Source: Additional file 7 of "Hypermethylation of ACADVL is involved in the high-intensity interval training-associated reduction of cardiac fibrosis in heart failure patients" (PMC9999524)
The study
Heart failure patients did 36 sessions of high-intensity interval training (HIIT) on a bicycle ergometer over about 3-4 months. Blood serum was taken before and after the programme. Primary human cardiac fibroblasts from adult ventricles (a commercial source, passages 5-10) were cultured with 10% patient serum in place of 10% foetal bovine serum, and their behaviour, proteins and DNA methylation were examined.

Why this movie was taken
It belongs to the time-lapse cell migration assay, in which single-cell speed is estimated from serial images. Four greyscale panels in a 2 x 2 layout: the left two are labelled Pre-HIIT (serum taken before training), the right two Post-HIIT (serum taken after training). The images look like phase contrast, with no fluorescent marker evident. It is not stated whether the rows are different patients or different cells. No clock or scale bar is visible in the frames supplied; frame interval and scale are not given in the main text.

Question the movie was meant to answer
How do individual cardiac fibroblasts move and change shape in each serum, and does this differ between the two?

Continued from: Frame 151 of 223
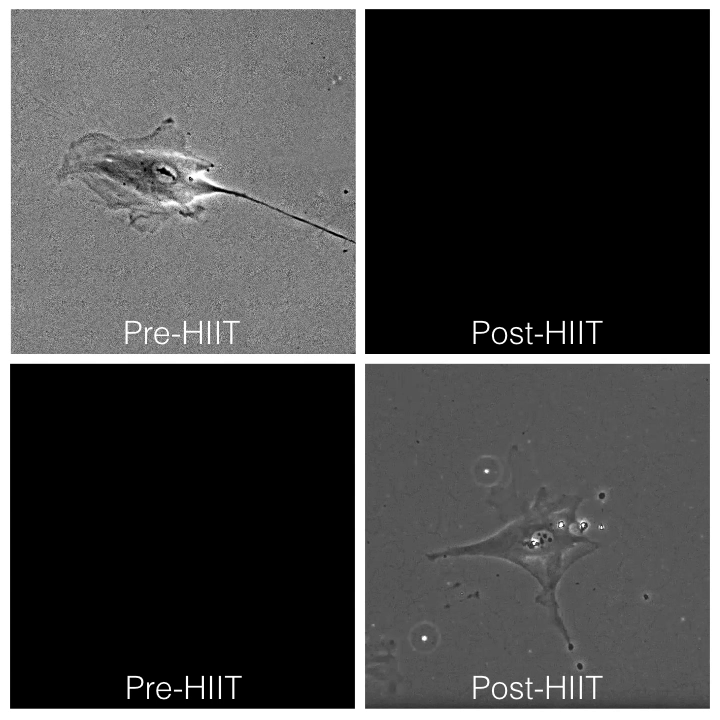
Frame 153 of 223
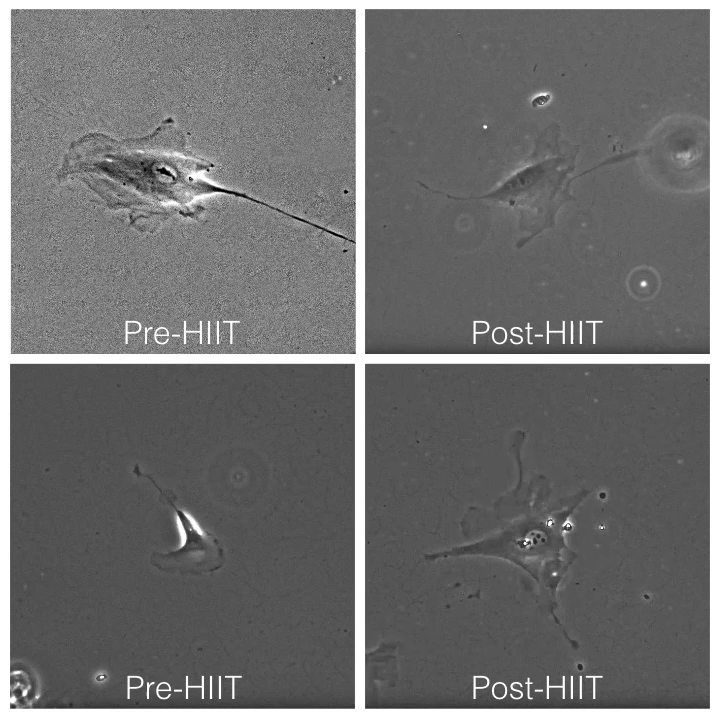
The multipolar post-HIIT fibroblast shifts its spreading from one flank to another in a single step, and its nucleus moves with the change, by about two-fifths of its length toward the remaining side arm. A slender upper arm with a broadened tip darkens along a path where only a faint, thin extension was visible before, and ragged lobes spread beside it. The opposite corner draws in as a spike extends above it, and the lower process thins into a beaded strand without its tip moving much. Loss of the corner's grip probably lets tension along the side arm pull the body across, while cytoplasm flows toward newly adhering fronts and the lower adhesions hold, as in its re-entry of the strand. The refractile granules move inward again, probably carried by retracting cortex or rearward flow.

The smaller pre-HIIT and flank-lamella post-HIIT cells reappear in their opening shapes, so a third pass through their recordings has begun. The larger pre-HIIT cell is unchanged, a held image rather than a pause. This is replayed behaviour, with no new evidence of a serum effect.

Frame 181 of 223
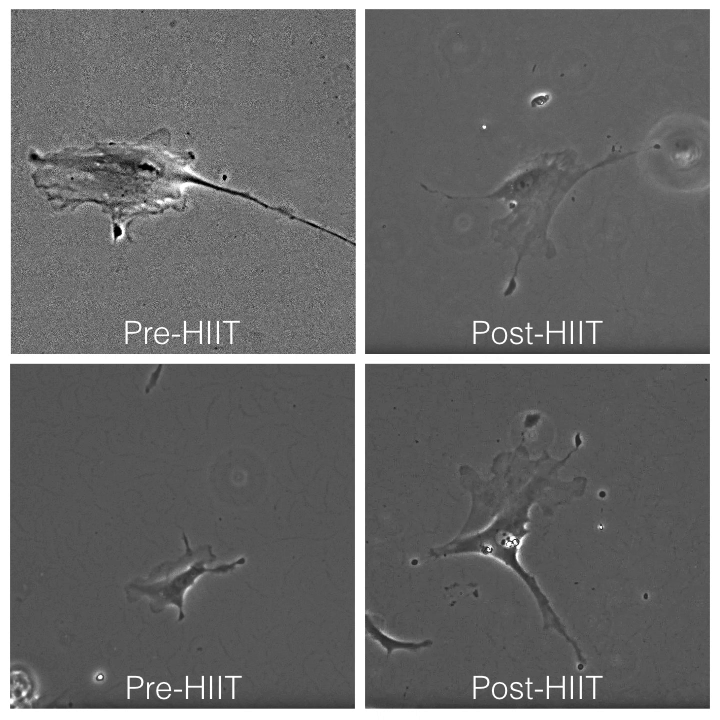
All four fibroblasts still retrace earlier behaviour, so this adds no serum evidence, but the timing of release becomes clearer. In the smaller pre-HIIT cell, the old tail's tip holds almost still while the body moves away and opposing arms extend. The tip then slides inward, fastest at the end, leaving a spike as the halo fades and the body flattens. Rear adhesions probably weaken gradually before giving way under myosin tension.

In the larger pre-HIIT cell, a lobe beside the tail base spreads, collapses into dark condensed tips, then disappears, while the nucleus creeps forward about two-thirds of its length. Small swellings on the persistent tail appear further out in some successive images, so it remains locally protrusive, perhaps through outward-moving actin waves like those that run from soma to tip in young neurons (PMC5372798).

The multipolar post-HIIT cell sharpens its axis: its side corner withdraws, the lower strand fills into a contracted arm, and upper lamellae enlarge. Its nucleus shifts sideways by more than one length, and one granule comes to lie over it. The flank-lamella cell narrows into a dense-tipped third arm with little nuclear movement.

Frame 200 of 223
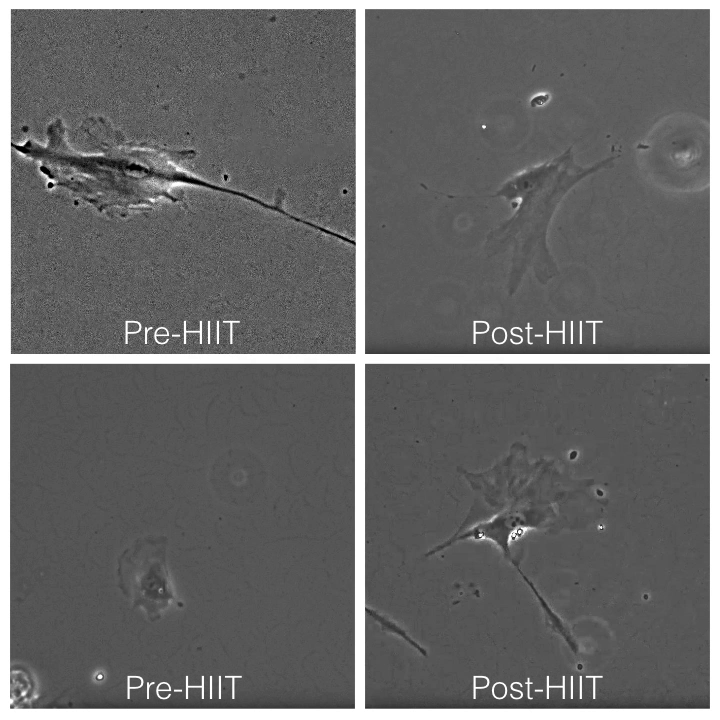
The smaller pre-HIIT fibroblast turns by giving its rear no lasting place, again as replay rather than new serum evidence. Its arms collapse, and it bends into a crescent with a lamella along the convex edge and a bright, probably thickened, contracted concave edge behind. That front-rear axis swings around before the last arm withdraws, leaving a dark bead nearby, and the cell flattens as the halo fades.

The larger pre-HIIT cell throws its leading arm out of view, then narrows it into a dark strand. Its nucleus creeps forward about half a length against a fixed speck, while the tail holds and sprouts a small side lobe, supporting local protrusion there.

In the multipolar post-HIIT cell, nucleus and granules shift toward the broadening lamella. Its thinning lower arm draws slightly away from the bead once at its tip, so the earlier picture of a fully held rear needs softening; slow sliding is likely. The flank-lamella cell's third arm loses its dense tip and widens into a split fan, its nucleus nearly still.

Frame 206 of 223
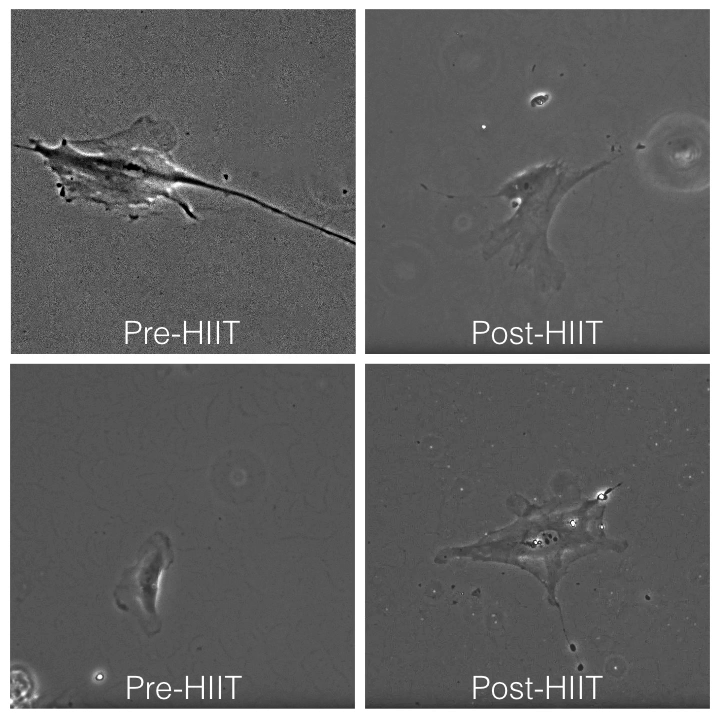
The multipolar post-HIIT fibroblast has ended its pass as a thicker, more tensed cell, seen because its panel blanks and restarts in the opening shape. Its last state has bright concave borders and a dark core between two arms, opposite the broad ruffled lamella, whereas its opening body is flat, suggesting that contraction had gathered cytoplasm around the nucleus. The lower arm's end still lies near the opening strand's inner bead, so any rear slippage was small and advance came mainly from the body shifting forward.

In one step, the larger pre-HIIT cell joins its separate upper lobes into a single lamella, narrows its leading arm and loses the tail's side lobe, showing that local tail protrusion is short-lived. A dark-tipped spike appears at the tail base while the nucleus holds.

The smaller pre-HIIT cell stretches into a spindle, its smooth, bright edge opposite its lamella, probably the contractile rear. The flank-lamella cell withdraws one fan prong but keeps the other. This is replay, without new serum evidence.

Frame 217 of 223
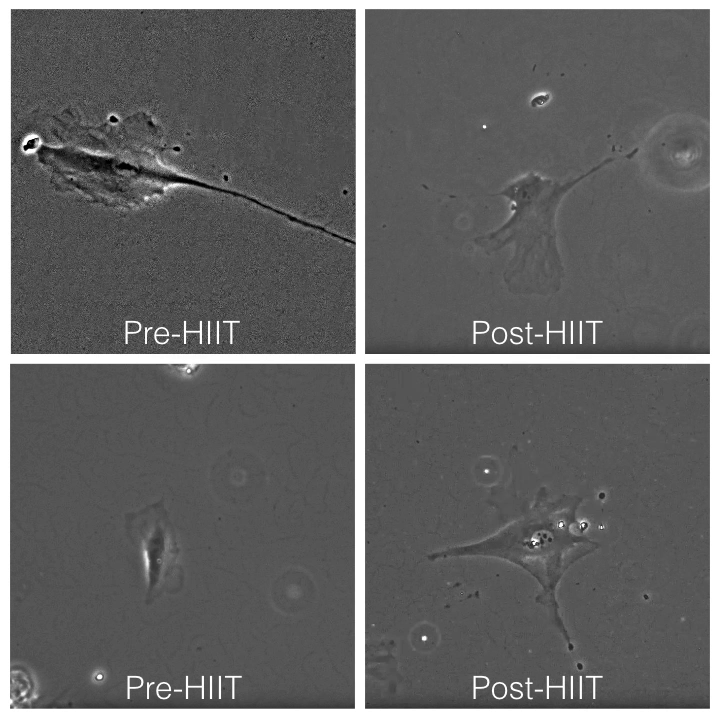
The smaller pre-HIIT fibroblast reverses its front-rear axis while its body drifts along its own length, again as replay. Its flank lamella gives way to end lobes, the body becomes compact and less bright as a fan spreads on the opposite flank, then it re-elongates with a lamella at its upper end and a lobe on that flank. The bright, smooth edge now lies on the former front side, so contraction probably relocates with the protrusion instead of marking a fixed rear. The body moves roughly two-fifths of its length, toward the upper end rather than toward either flank fan, so the flank fans do not set its course here.

The larger pre-HIIT cell loses its tail-base spike as its upper lamella collapses into dark-tipped lobes, respreads into a peak, then turns ragged. Its nucleus and tail hold, again uncoupling edge turnover from travel.

In the multipolar post-HIIT cell, the lower strand refills while its end beads stay put. The opposite corner withdraws, leaving a bead, and granules move toward the nucleus. The flank-lamella cell merges its prongs into one fan as its opposite arm thins. None of this adds serum evidence.

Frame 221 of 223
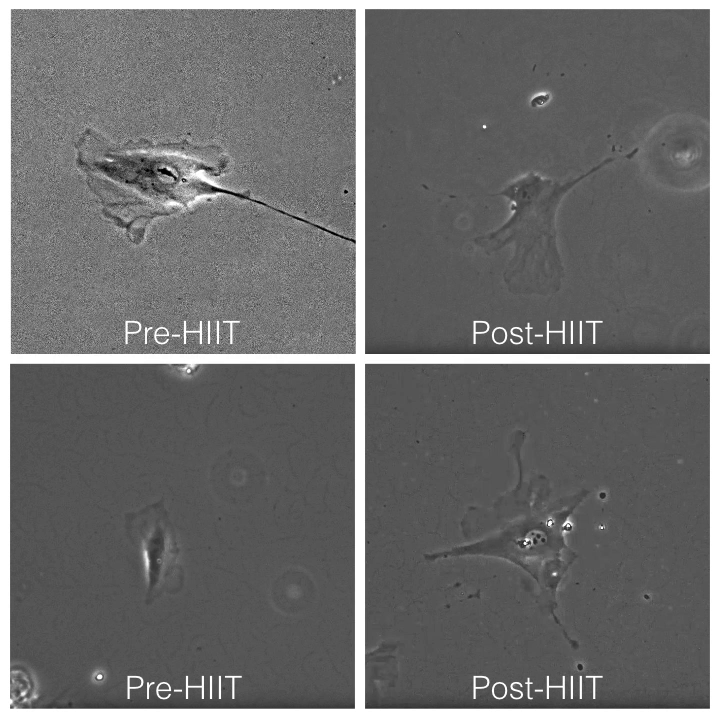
The larger pre-HIIT fibroblast redistributes spreading around its edge while its nucleus edges forward only about a fifth of its length, again as replay after its recording restarts. From the opening shape, its pointed front broadens into a lamella and the gap between that front and the lower protrusion partly fills in, while the peaked upper lamella flattens and a dark-tipped lobe spreads over the tail base. Actin assembly is probably rising at some sites as adhesions fail at others. The tail stays straight, with a small swelling near its base, so the rear is probably still under tension.

The multipolar post-HIIT cell again extends its slender upper arm and draws in its side corner as a spike forms above. Two refractile granules move toward the nucleus while a third, outside the edge, stays put, so the moving pair is probably coupled to the cell and the third stuck to the substrate.

The other two panels are unchanged because they hold the same image. No serum difference is evident.

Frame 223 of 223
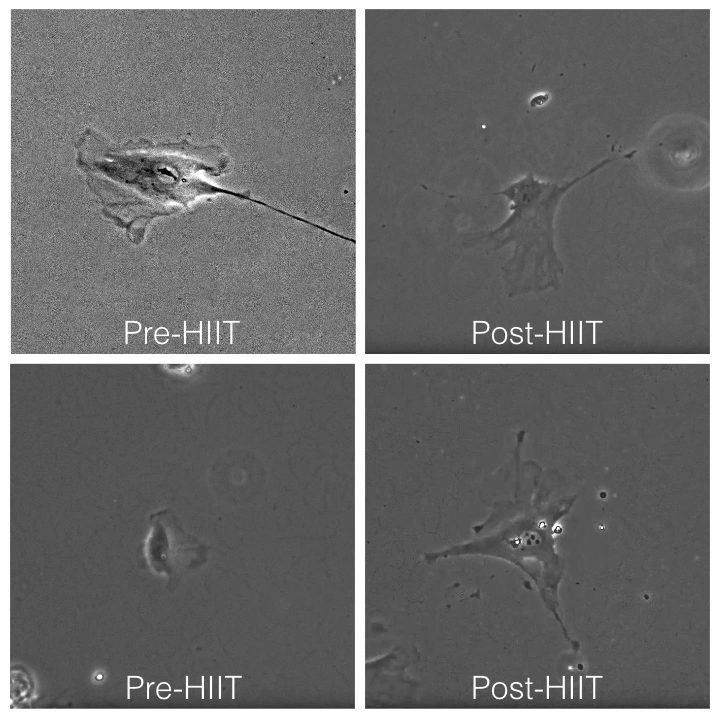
The multipolar post-HIIT fibroblast is pulling in several competing fronts at once, again as replay. In one step its slender upper arm thins behind a condensed, dark tip, a neighbouring lobe collapses to a dark-tipped spike, and the side corners draw in, while cytoplasm fills the base of the lower strand. Protrusion is probably failing there while adhesions at the tips still hold, so retracting membrane gathers around them. Nucleus and paired granules shift slightly together away from the withdrawing corner as the outer granule stays put, strengthening the view that only the pair is cell-bound.

The smaller pre-HIIT cell shortens from spindle to crescent, trading its end lamella for a flank fan with little travel. The flank-lamella post-HIIT cell lengthens its side lobe while its far edge turns ragged and its nucleus holds. The larger pre-HIIT panel is unchanged, probably held.

The movie ends with edge remodelling outpacing travel in both sera; two cells each cannot establish a serum effect.

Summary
Cardiac fibroblasts crawl by coupling protrusion, adhesion, contraction and rear release. From other work, Arp2/3-driven actin pushes out lamellipodia, integrins grip and myosin II pulls; none of these molecules is imaged here. The recordings are short loops of only 16–18 different images per cell, each held for several frames. The first pass ends by about frames 65–74 and all later frames are replays, so times are frame numbers only.

The smaller pre-HIIT cell starts fan-first with a thin tail (frame 1), sends out side arms and withdraws the tail by about frame 34. It travels most of a cell length, then doubles back by about half a length while relocating its front, ending as a tailless crescent (frames 64–73). The larger pre-HIIT cell spreads and collapses lobes while its nucleus creeps steadily forward nearly two nuclear lengths on a persistent tail. The post-HIIT flank-lamella cell turns its lamella into an arm (frame 34; replayed at 181) and back into a fan (frames 64–70); its nucleus barely moves until the fan has formed, then slides toward it (frames 60–73). The multipolar post-HIIT cell gains one dominant lamella opposite a taut arm (frame 64; replayed at 133). Its nucleus drifts sideways, then turns toward that lamella, a net shift of nearly two nuclear lengths.

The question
Partly. The movie shows clearly how individual fibroblasts move and change shape, but not whether the serum changes this. In both sera, edges remodel faster than bodies travel, and long processes persist (frames 70, 133). Net nuclear shifts are similar in the larger pre-HIIT and multipolar post-HIIT cells when each is scaled to its own nucleus. Cells differ within each serum: one pre-HIIT cell loses its tail and turns back, the other keeps its tail and goes straight; one post-HIIT cell polarises, the other mostly reshapes a flank. With two cells per serum, two of the four loops out of step, and no clock or scale bar, speeds cannot be compared. The replays add no independent evidence, and no consistent serum difference is visible.

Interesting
1. A lasting tail may keep a cell on course rather than hold it back. The larger pre-HIIT cell keeps its tail and its nucleus advances evenly in an almost straight line, whereas the smaller one loses its tail and doubles back. The multipolar cell keeps a rear arm yet bends its path, so the rule is not strict. Fairly sure of the paths, unsure of the cause; the far end of the long tail is out of view. Test: image paxillin and myosin II, cut tails by laser, and track edge and nucleus in many cells per serum.

2. The multipolar cell's lower strand refills with cytoplasm beside beads that stay put (frames 1, 181), suggesting a retained adhesive track that could bias later protrusion. Moderately sure of the refilling; the track is a guess. Test: label membrane, integrin and fibronectin, then remove the strand.

3. Retracting arms gather into dark tips (frame 181), and beads sometimes remain outside the edge; one left at the multipolar cell's withdrawn corner stays until its recording ends. These could be contracted membrane around stubborn adhesions or shed fragments such as migrasomes, which form at the tips and junctions of retraction fibres, including those of fibroblasts (PMC11473597); debris explains some. Fairly sure of the tips, low confidence in shedding. Test: live membrane and tetraspanin-4 imaging, followed by electron microscopy.

